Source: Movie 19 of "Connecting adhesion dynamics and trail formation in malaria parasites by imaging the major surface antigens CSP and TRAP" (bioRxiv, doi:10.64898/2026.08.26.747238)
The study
The authors film Plasmodium berghei sporozoites, isolated from mosquito salivary glands, on a glass-bottom dish. They use orbital-ring TIRF microscopy, which excites mainly the fluorophores close to the glass, to follow tagged surface proteins and actin during movement.

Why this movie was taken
It is part of the work on the motor machinery under the parasite membrane. The sporozoite expresses an actin chromobody fused to GFP, a nanobody that recognises actin filaments. According to the figure legend it was treated with 100 µM TLCK, a serine-protease inhibitor used to block rhomboid cleavage of the adhesin TRAP. Single panel, one fluorescence channel, shown in inverted grey (darker means more GFP signal). The printed clock, apparently min:s, runs from 00:00 to 00:22 over 45 frames, so about 0.5 s per frame; the methods give 1 s for this line, so the interval is not certain. Scale bar 5 µm.

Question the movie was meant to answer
Where is the actin chromobody signal found while the sporozoite is filmed, and does its distribution change over time?

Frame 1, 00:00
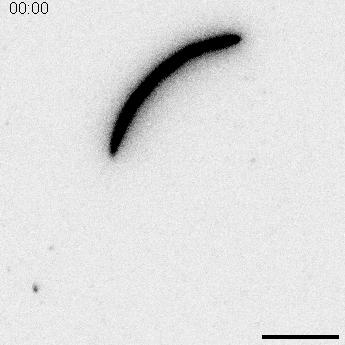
This Plasmodium berghei sporozoite is a crescent-shaped cell that glides without the crawling shape changes of an amoeba, using a motor beneath its plasma membrane. In the standard model, myosin A, anchored on the inner membrane complex, pushes actin filaments rearward. Connector proteins link those filaments to the tails of adhesins such as TRAP, whose outer domains grip the substrate, so the cell moves forward. Rhomboid cleavage then sheds TRAP and helps release adhesions. TLCK blocks TRAP shedding in bulk assays [PMC3406075]; the test is where actin filaments lie, and whether they redistribute, when adhesins may stay uncleaved.

At this moment the chromobody fills the parasite from end to end, along a smooth arc about 12 µm long and 1 µm wide, with no distinct cap at either pole. This need not mean that filaments are uniform: unbound chromobody also fluoresces, single filaments are too thin to resolve here (cryo-tomography of P. falciparum sporozoites finds them mostly submicrometre, some up to 850 nm long [PMC12019134]), and the signal is displayed so dark that internal differences would be hidden. Strong signal along the whole arc suggests that much of the cell lies close to the glass. One pole tapers more than the other, but this frame cannot establish which is apical, or whether the parasite is gliding or stalled. No labelled trail extends from either pole.

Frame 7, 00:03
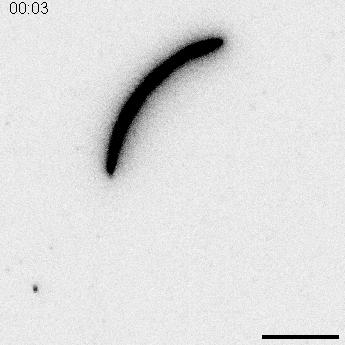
The sporozoite is gliding forward, which settles what the first frame could not. Both poles advance about 1.2–1.3 µm along the cell's own curve, while small spots on the glass stay put, so this is neither stage drift nor stretching. The more tapered pole leads and is therefore probably apical, since sporozoites normally glide apical end first. The crescent holds its shape, consistent with its stiff pellicle of subpellicular microtubules and inner membrane complex.

Progress is steady, without a visible stall and release. By the printed clock the speed is about 0.4 µm/s, below the 1–2 µm/s common for untreated sporozoites. Slower adhesion release under TLCK could explain that, but one cell without a control cannot show it. The motor evidently still produces net movement despite the inhibitor.

The chromobody still fills the whole cell, with no convincing shift toward either pole. Any filament flow is probably hidden by the strong overall signal.

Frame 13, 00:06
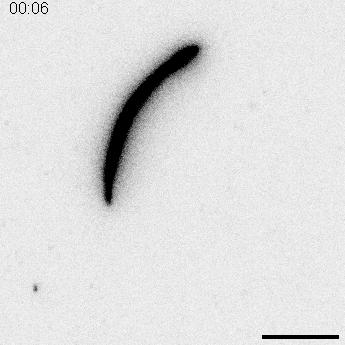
The sporozoite keeps gliding with its tapered pole in front, and somewhat faster than before. The front advances about 1.9 µm and the rear about 1.6 µm in 3 s, or roughly 0.5–0.6 µm/s by the printed clock. The rear follows the track already taken by the body, as expected if adhesins pull the cell along its long axis. Neither pole stays pinned, so rear adhesions are still letting go. TLCK may be blocking cleavage incompletely, or adhesions may release by mechanical rupture without it.

The earlier note that the crescent holds its shape needs softening: the cell flexes slightly, its front and rear straightening while the bend becomes concentrated near the middle. Uneven grip along the body could load the stiff but elastic pellicle this way, though a pole tilting relative to the glass could look similar.

The chromobody still fills the cell, with no lasting enrichment at either pole, so any redistribution of filaments during this faster movement remains unresolved.

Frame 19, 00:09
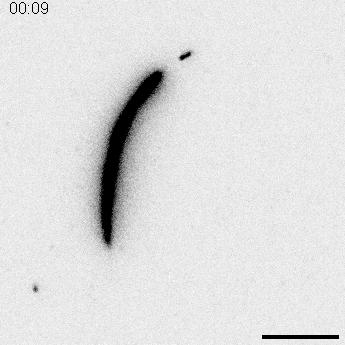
The sporozoite is held briefly at its rear, then glides away and leaves a piece of itself behind. While the rear is restrained the front creeps on at roughly 0.6 µm/s; the rear pole narrows into a thin tail stuck to the glass. As the tail draws out and separates, the front reaches about 1.1–1.2 µm/s, suggesting that this adhesion had been resisting the motor. This qualifies the previous note that rear adhesions were still letting go.

The remnant, about 0.8 µm long, stays fixed along the old track and carries strong chromobody signal. It is probably a pinched-off membrane tube containing actin filaments, free chromobody or both; an unseen membrane tether could still link it to the cell. Failed adhesin cleavage under TLCK would fit, with membrane tearing before adhesion releases, but sporozoites also shed membrane normally. Apart from this loss, the cell stays filled with signal, with no resolved shift inside it.

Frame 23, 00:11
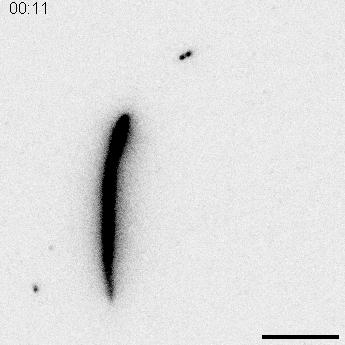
Freed from its rear adhesion, the sporozoite now glides at full speed: both poles advance about 3.5 µm in roughly 2 s, or about 1.7 µm/s by the printed clock, slowing slightly toward the end. This is within the range of untreated sporozoites, so the earlier slow phases probably reflect transient adhesion drag rather than a persistently weakened motor. Front and rear move together, and the rear again follows the body's track.

The cell straightens as its strong bend relaxes, perhaps because the pellicle is no longer loaded by the stuck rear. The leading tip becomes thinner and fainter, which could mean that it lifts from the glass as easily as that it holds less actin.

The remnant stays put, now over 5 µm behind, and its signal resolves into two puncta about 0.5 µm apart. A membrane tube beading into two vesicles, or its contents condensing at two attachment points, could produce this. The rest of the cell shows no resolved chromobody redistribution.

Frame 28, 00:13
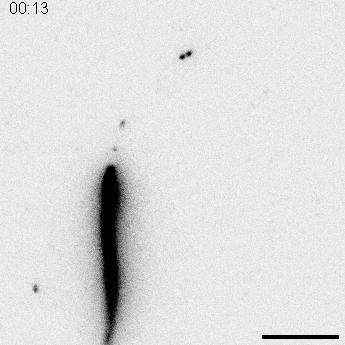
The sporozoite keeps gliding at about 1.4 µm/s and probably now sheds material in small doses, without being held back. The rear pole advances about 3.5 µm with no clear stall. It briefly ends in a point, and as it moves on, two faint puncta about 1.7 µm apart are uncovered one after the other on its track. They are much weaker than the earlier paired remnant, which has not moved. Small rear adhesions may tear off scraps of membrane with a little chromobody-labelled cytoplasm before they can load the motor heavily. The body covered both sites from the start, though, so spots already on the glass are not excluded; a resting spot half uncovered by the pole would also look like a point. Incomplete TRAP shedding under TLCK could promote shedding, but normal trail deposition would look similar, and the signal cannot show whether the spots contain filaments.

The front now curves against the cell's previous bend, making a shallow S, either by flexing of the pellicle or by a roll about the long axis. The leading tip is still thin and faint and has reached the field edge. No actin redistribution is resolved inside the cell.

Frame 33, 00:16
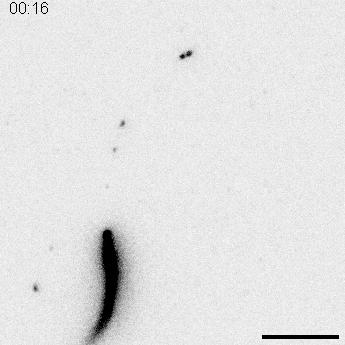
The sporozoite keeps gliding fast and is now turning the other way. The rear pole advances about 4.2 µm without stalling, roughly 1.4–1.7 µm/s by the printed clock, so its rear adhesions release without visibly loading the motor despite TLCK. The front swings out to the opposite side from the track's earlier curve, and the shallow S becomes mostly one reversed bend. The path so far curved counterclockwise, the sense sporozoites mostly take on flat surfaces [PMC12884444]; this bend steers the cell clockwise. It stays near the same place on the glass while the body slides through it, which favours a flexible pellicle following the front's path over a rigid roll, though some rolling remains possible.

The rear pole is now a narrow, rounded end, and it leaves no new scrap that can be identified. A barely visible spot uncovered about 2.5 µm beyond the second punctum was already on the glass before the cell arrived, so it is probably debris that the cell glided over.

The front pole has left the field, so the shorter visible body is not contraction and actin there cannot be judged. The remaining body shows no resolved chromobody shift.

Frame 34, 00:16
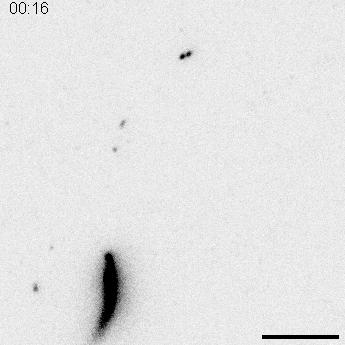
The sporozoite speeds up: its rear pole advances about 1.5 µm in a single frame step, against about 0.6–1.0 µm per step just before. The jump is real whatever the frame interval; at the printed 0.5 s it means about 3 µm/s, above the 1–2 µm/s average for sporozoites on glass [PMC12884444]. The motor is plainly not being held back at the rear. The shoulder on the body smooths into a single gentle bend and the rear stays blunt, with no drawn-out tail, as expected if the rear adhesions let go easily here despite TLCK. Loss of grip farther forward could also let the rear slide faster, but contact there is not measured directly.

The body still fades near the field edge, although a more rearward segment, probably near mid-cell, now occupies that spot. This favours edge illumination or local lift from the glass over actin loss in one part of the cell. No chromobody redistribution is resolved.

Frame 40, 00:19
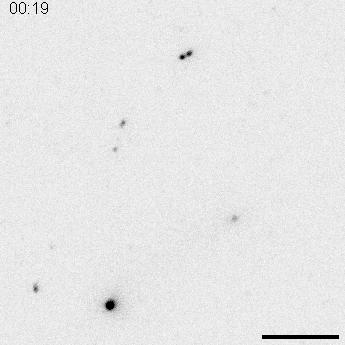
The sporozoite has stopped gliding and probably let go of the glass along most of its body, leaving only its rear pole attached. The rear makes one more fast advance of about 1.7 µm in half a second, then slows over about 1.5 µm more to a halt. Meanwhile the contact abruptly shortens to about 1.4 µm, well clear of the field edge, then shrinks to a stationary dot about 0.6 µm wide. The cell therefore did not simply glide out of view; more likely the front and middle tilted up beyond the TIRF excitation. A large shed remnant is possible but fits this progressive shrinkage less well. Sporozoites are known to attach by one end and swing the rest, called waving [PMC12884444], and another sporozoite filmed for this study also shrinks to a rear dot and then lies down again.

The concentrated signal mainly marks the contact and does not show actin moving rearward. A standing rear pool of label is not excluded: that other cell carries a bright rear spot even while its whole length is down. The rear evidently still holds a firm adhesion, so easy release there did not last; TLCK could contribute.

At 00:19 a faint spot appears about 10 µm away, within reach of a 12 µm cell. It may be the front pole swinging back down to the glass, but one frame cannot exclude drifting material.

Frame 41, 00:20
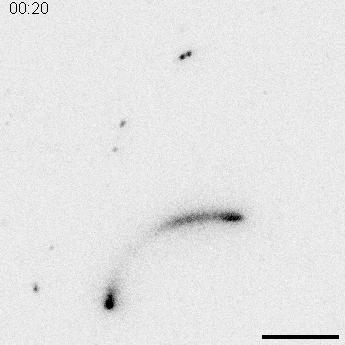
The sporozoite has swung its body back down and now touches the glass at both ends, bridging between them. Its rear pole is still fixed where it stopped, while the front segment lies near the faint spot seen at 00:19. A continuous arc of about 12 µm joins the two, matching the cell's original length. This supports tilting and pivoting on the rear adhesion, and rules out both the shed remnant and drifting material considered earlier. The front had left the field and now points back into it, so the cell has reoriented widely within a few seconds.

The rear contact lengthens toward the body as the cell leans over. The middle is nearly invisible, probably arched above the TIRF excitation, so strong signal at the poles need not mean polar actin. Other studies describe sporozoites attaching stepwise, ends before middle. The smooth curve probably reflects the pellicle's elastic recovery. Whether the motor or passive swinging brought the front down is unclear; gliding has not resumed.

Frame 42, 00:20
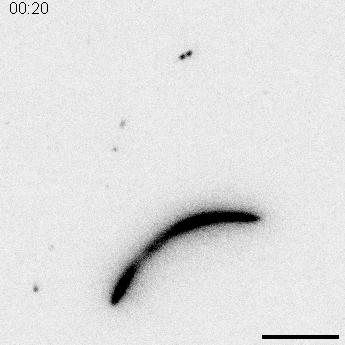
The sporozoite has laid nearly its whole length down on the glass within one printed second, so it is adherent again after bridging between its poles. Chromobody signal now fills the former gap in a continuous crescent of about 12 µm. The rear contact has lengthened to nearly 3 µm and rotated into line with the body, while the front contact has spread back to meet it. A thinner, weaker neck about 3 µm from the rear is probably the last part still slightly raised. This rapid return supports lift from the glass, not actin loss, as the cause of the dim middle.

The front tip extends about 1 µm while the rear shifts only about 0.3 µm. Flattening of the arch explains most of this, though the motor may be starting to pull; gliding is not yet established. No polar actin enrichment is resolved.

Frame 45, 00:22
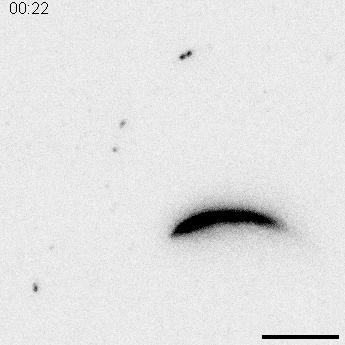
The sporozoite releases its rear adhesion and glides again, settling the previous note's doubt. Its rear pole first swings about 1 µm toward the inside of the curve while moving forward, then follows the body, advancing about 6 µm in total. That is about 4 µm/s at the printed 0.5 s per frame, or 2 µm/s, a more usual speed, at 1 s. In the first step the rear moves about 2 µm but the front only about 1.3 µm, so the cell's ends draw together: elastic recoil of the bent pellicle probably adds to the motor's pull. No new remnant marks the holding point, so this firm adhesion let go without leaving visible membrane, despite TLCK.

The cell now turns clockwise, opposite to its counterclockwise start and in the sense of the bend that formed before it lifted. It may have come down on another flank, though its roll cannot be seen.

The raised neck closes as the rear half settles flat, while the front fades well before the field edge, probably because it is lifting from the glass again. Chromobody signal therefore follows contact, and across the movie it shows no resolved actin redistribution. The saturated display could hide one: other recordings from the same set, shown unsaturated, are brighter toward the rear.

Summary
A sporozoite glides when, in the standard model, myosin beneath its membrane drives actin filaments rearward and linked adhesins such as TRAP grip the glass. Under TLCK, this cell still moves, but unevenly. It starts at about 0.4 µm/s (00:00–00:03), with its tapered, probably apical pole leading. By 00:09 a rear adhesion has restrained it, drawn out a tail and torn off a chromobody-bearing remnant. Freed, the cell reaches about 1.7 µm/s by 00:11, probably leaves two weak puncta on its track, reverses its bend by 00:16 and briefly reaches about 3 µm/s by the printed clock (00:16–00:17). By 00:19 it stops and probably tilts up on its rear pole, so only a 0.6 µm contact is seen. Around 00:20 the front lands about 10 µm away and the body settles between the two contacts. By 00:22 the rear has released without a visible remnant and the cell glides on clockwise, opposite to its starting sense. Adhesion and release therefore seem to set its pace more than loss of motor power, though this movie has no untreated control.

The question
The movie answers this partly. Chromobody signal fills the whole sporozoite at 00:00 and 00:09, with no lasting enrichment at either pole, and some leaves in the shed remnant (00:09–00:22). The visible pattern changes greatly at 00:17–00:22, but the rapid return of a full-length crescent shows that this mostly reflects which parts lie near the glass. The dot at 00:19 is therefore not evidence that actin moved to the rear. No redistribution inside the cell is resolved. The display is saturated, and unbound chromobody also fluoresces, so filament flow or polar enrichment could be hidden. That matters because other sporozoites in the same set of recordings (Movies 16–18), shown unsaturated, are mostly brighter toward the trailing pole. TLCK's effect cannot be judged from one treated cell.

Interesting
1. The rear pole tears off a remnant that later resolves into two puncta (00:09–00:16). Adhesins left uncleaved may hold until membrane fails; sporozoites with cleavage-site TRAP mutations also stick at their posterior end and glide at about 0.5 instead of 2 µm/s [PMC3406075]. But CSP-labelled cells in this study's Movies 1–3, apparently untreated, also draw out and shed membrane. The loss is clear; its cause is uncertain. A membrane dye with tagged TRAP, with and without TLCK and in those mutants, would test this.

2. The cell apparently pivots on its rear and reattaches at both ends before its middle (00:19–00:20), which could let it change direction. The sporozoite in Movie 18 does much the same, so the sequence is not unique to this cell. I am fairly confident of it, but not of whether the motor brings the front down. Alternating TIRF with epifluorescence would show the raised body, and cytochalasin D, added to pivoting cells, would test the need for actin.

3. The body reverses its bend, which stays near one place on the glass as the cell slides through it (00:13–00:16), and the cell still turns clockwise after landing (00:22), against the usual counterclockwise bias [PMC12884444]. The pellicle may flex to follow the front's path; the lasting change of sense could instead mean that the cell came to lie on another flank. I am moderately confident of flexing, since rolling could contribute. Fast 3D imaging of labelled subpellicular microtubules would separate bending from rolling.

